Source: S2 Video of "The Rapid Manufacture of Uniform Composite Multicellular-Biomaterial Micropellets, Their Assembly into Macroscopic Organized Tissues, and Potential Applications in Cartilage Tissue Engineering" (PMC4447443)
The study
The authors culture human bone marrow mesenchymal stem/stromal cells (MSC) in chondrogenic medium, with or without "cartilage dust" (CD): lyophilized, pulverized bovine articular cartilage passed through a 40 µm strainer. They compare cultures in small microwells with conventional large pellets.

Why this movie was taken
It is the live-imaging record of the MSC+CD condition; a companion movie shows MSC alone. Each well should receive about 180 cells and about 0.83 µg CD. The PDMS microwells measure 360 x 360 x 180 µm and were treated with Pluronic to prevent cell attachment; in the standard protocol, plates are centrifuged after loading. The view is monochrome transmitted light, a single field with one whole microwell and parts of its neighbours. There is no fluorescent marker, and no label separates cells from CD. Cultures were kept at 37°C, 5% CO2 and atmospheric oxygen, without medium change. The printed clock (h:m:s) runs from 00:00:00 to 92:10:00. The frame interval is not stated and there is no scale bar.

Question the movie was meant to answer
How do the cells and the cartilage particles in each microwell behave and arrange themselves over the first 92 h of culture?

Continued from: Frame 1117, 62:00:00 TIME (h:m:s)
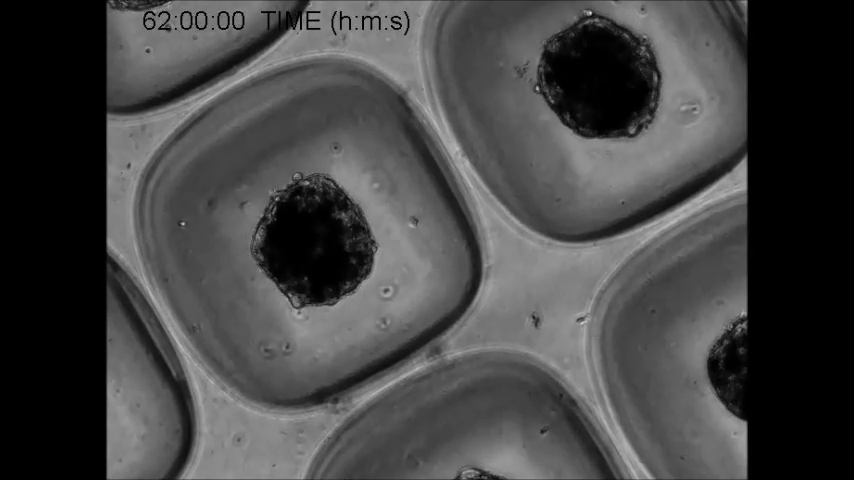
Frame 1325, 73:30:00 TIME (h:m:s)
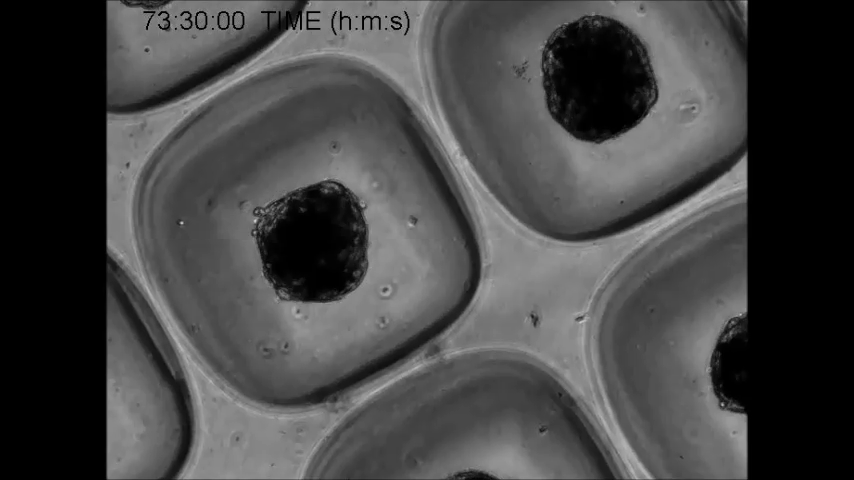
Surface cells keep turning the central aggregate, with a full reversal, while the outer covering stays mostly intact. The pale corner rides clockwise from the lower left to the left flank by 64:20, roughly 70°, stalls until about 65:40, then goes on to the upper left by 67:00, some 60° more. A round bead at the top is carried the same way until it fades near 65:20. From 67:20 the body turns back: the corner returns to the left flank by 68:00 and the lower left by 69:40, and a bead group first clear at the top by 68:40 is carried to the upper left by 70:20. Floor debris stays put, so traction again reverses.

The aggregate narrows by about 15–20 µm between 68:00 and 69:40, but only because its long axis turns toward vertical; the axes themselves keep their lengths. Over the whole interval both footprints fall by about 5–7%, so slight further compaction is possible.

The translucent border persists along much of the central margin but is thin or absent on the right, so the presumed cell mantle is uneven. The round beads stay for about five hours, longer than brief blebs would; they may be loosely held, rounded or dying cells. The neighbour ends smooth and nearly bead-free, perhaps with such cells reincorporated, shed or hidden.

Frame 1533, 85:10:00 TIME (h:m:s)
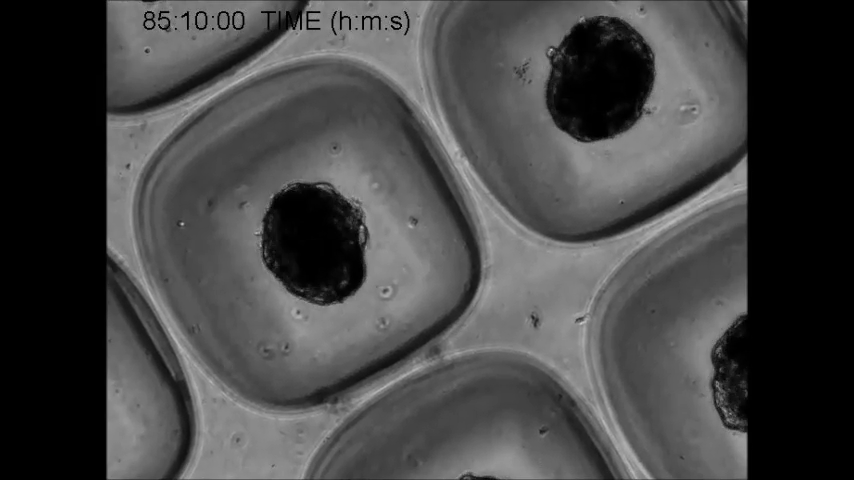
Surface cells keep remodelling the covering while the central core holds together, its footprint falling by about 6%. Two groups of cells protrude at once. Among the long-lived beads at the upper left, a large translucent blister swells from 75:10, peaks near 75:30–75:40 and sinks into lower lumps by 76:00; these beads are gone by 76:50. Meanwhile a separate dome grows at the upper right from about 75:10. A counterclockwise turn of about 30° brings that dome to the top by 77:10, where it narrows into a pale peak. From 79:40 the peak moves toward the upper left and spreads into low translucent flaps along the left flank by 80:00–83:00, so rounded cells have probably flattened again. No new bodies collect on the floor, so the beads were more likely reincorporated or hidden than shed.

From about 82:40 lens-shaped pockets, later with fresh beads, mark the right flank, where the covering had looked thin. Elsewhere the pale border becomes patchier, so the presumed mantle is not steadily thickening.

The upper neighbour's long axis swings about 60° one way by 82:00 and back again by 85:10 with its elongation unchanged, so it turns as a unit rather than reshaping. Its footprint also falls by about 6%, so slow compaction may continue in both wells. A round body appears on its margin at 84:00. No sorting or large release of the presumed dust is evident.

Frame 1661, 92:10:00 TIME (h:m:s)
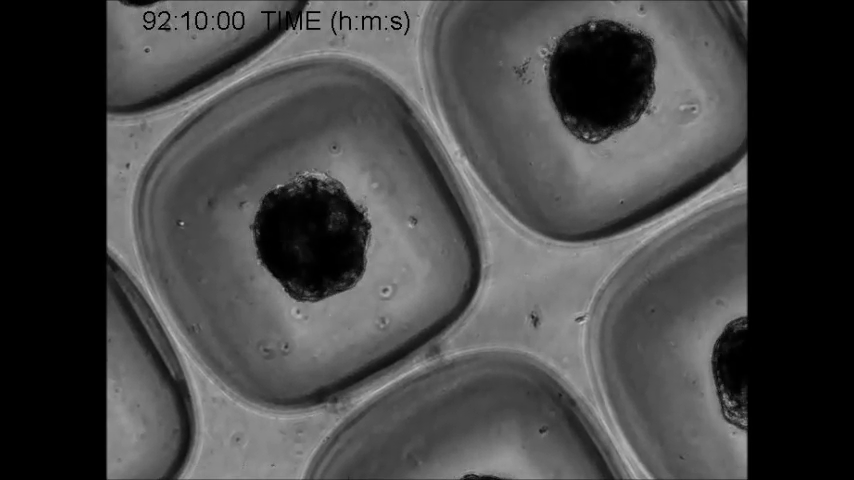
Surface cells keep turning and remodelling an otherwise intact aggregate to the end. The central blister stays on the right flank until 87:30, domes out higher at 89:50, then flattens along the upper right by 91:00, carried counterclockwise by a small turn that also shifts a lower corner. A second group of tiny beads gathers above the top from about 90:50, while the blister is still visible at the upper right until about 91:30, so the pale, beaded cap at 92:10 is probably a different set of cells. Several hours is long for an ordinary bleb, so for the blister a rounded or loosely attached cell, or a small group, is likelier. The late scatter of fine beads could be blebbing or fragmenting surface cells.

The central footprint grows by about 7% as its outline rounds, probably by rolling; cell spreading or growth remains possible, but the neighbour barely changes. The round body on the neighbour shifts down its flank with the turning, is gone by 91:40 and leaves faint beads beside the margin, perhaps shedding or breakdown.

Overall, the cells gathered the presumed dust into cohesive, motile aggregates. Most compaction came within about a day, then continued slowly: from about 21 h to the end the footprint falls roughly 17% here and 24% in the neighbour. The pale, probably cell-rich edge stayed uneven and was least complete late on. Transmitted light can't show whether they made cartilage matrix.

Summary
Marrow stromal cells, denied a grip on the Pluronic-treated floor, pull on one another and probably on the cartilage particles. At 00:00 each well holds a ragged heap of round cells around opaque material. By 00:40 linked lobes move inward together, and by 04:00 the surface is continuous and the central footprint has fallen by more than a third. This fits adhesion plus actomyosin tension, though neither was measured. By about 20:50 the central aggregate is a compact, nearly opaque body about 155 µm across, with 40% of its starting footprint.

Compaction then slows but does not stop: from about 21 h to 92 h the footprint falls by roughly 17% in the central well and 24% in the upper neighbour. Rolling can't easily explain a parallel fall in both. Meanwhile the aggregates turn as units, stopping and reversing, sometimes by 120° within three hours (38:50–41:40) or 50° within 20 minutes (about 61:00). A pale, probably cell-rich border covers most of the central margin at about 56–70 h, then becomes patchy. Beads and blisters come and go there until 92:10.

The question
Largely answered for behaviour, partly for arrangement. Cells and cartilage dust gather into one main cohesive aggregate in the central and upper wells, which are the ones visible in full or nearly so. Frames at 00:00, 00:40, 04:00 and 20:50 show this clearly. The opaque material stays inside, and little floor debris is left by 92:10, so large-scale exclusion of dust is unlikely.

The companion movie of cells alone helps. There the measured aggregate stays translucent, passing about 55% of the floor's brightness at 21 h against about 10% here, so the opacity very probably comes from the dust. Cells alone also close up faster: they halve their footprint in about 2 h and are near their final size, a little over 100 µm, by 4–6 h, where the dust-laden aggregate needs most of a day. Dust therefore probably slows compaction and enlarges the aggregate. One main well was measured in each movie and the starting heaps differ in size, so this is a comparison of examples.

The internal arrangement is not resolved. Cells and particles seem intermingled early; frames from 50:30 to 70:00 suggest a cell-rich rim around a dust-rich core, but thickness and focus could mimic it, and the border does not last evenly. Whether cells grip or merely trap particles, and whether they make cartilage matrix, cannot be judged.

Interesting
1. Whole aggregates rotate and reverse, with neighbours sometimes turning oppositely (21:30, 31:50, 40:00) while debris stays still. The cell-only aggregate rotates and reverses too, so the motion does not need dust and is probably driven by shifting traction of surface cells. I am confident of the rotation, moderately of the cause. Test: label nuclei, image in 3D, and inhibit myosin or Arp2/3.

2. The central aggregate keeps a flat flank and corners for many hours and goes on shrinking slowly, whereas the cell-only aggregate does not shrink after its first hours and even grows slightly. Aggregates about 140 µm across against about 108 µm at the end imply, if both are spheres with similar cell numbers, that over half the volume is dust and associated space. Jammed, hydrated particles could delay rounding, and their gradual packing or digestion could explain the slow shrinkage. Moderate confidence in the first, low in the second. Test: vary the dust dose, measure stiffness, and inhibit matrix proteases.

3. The pale border, with blisters and beads lasting hours, could be cells forming a mantle, while some round up, detach or die. Low to moderate confidence. Test: label cells and dust separately, add viability and caspase dyes, and section at 24, 60 and 92 h, staining for collagen II and newly made matrix.

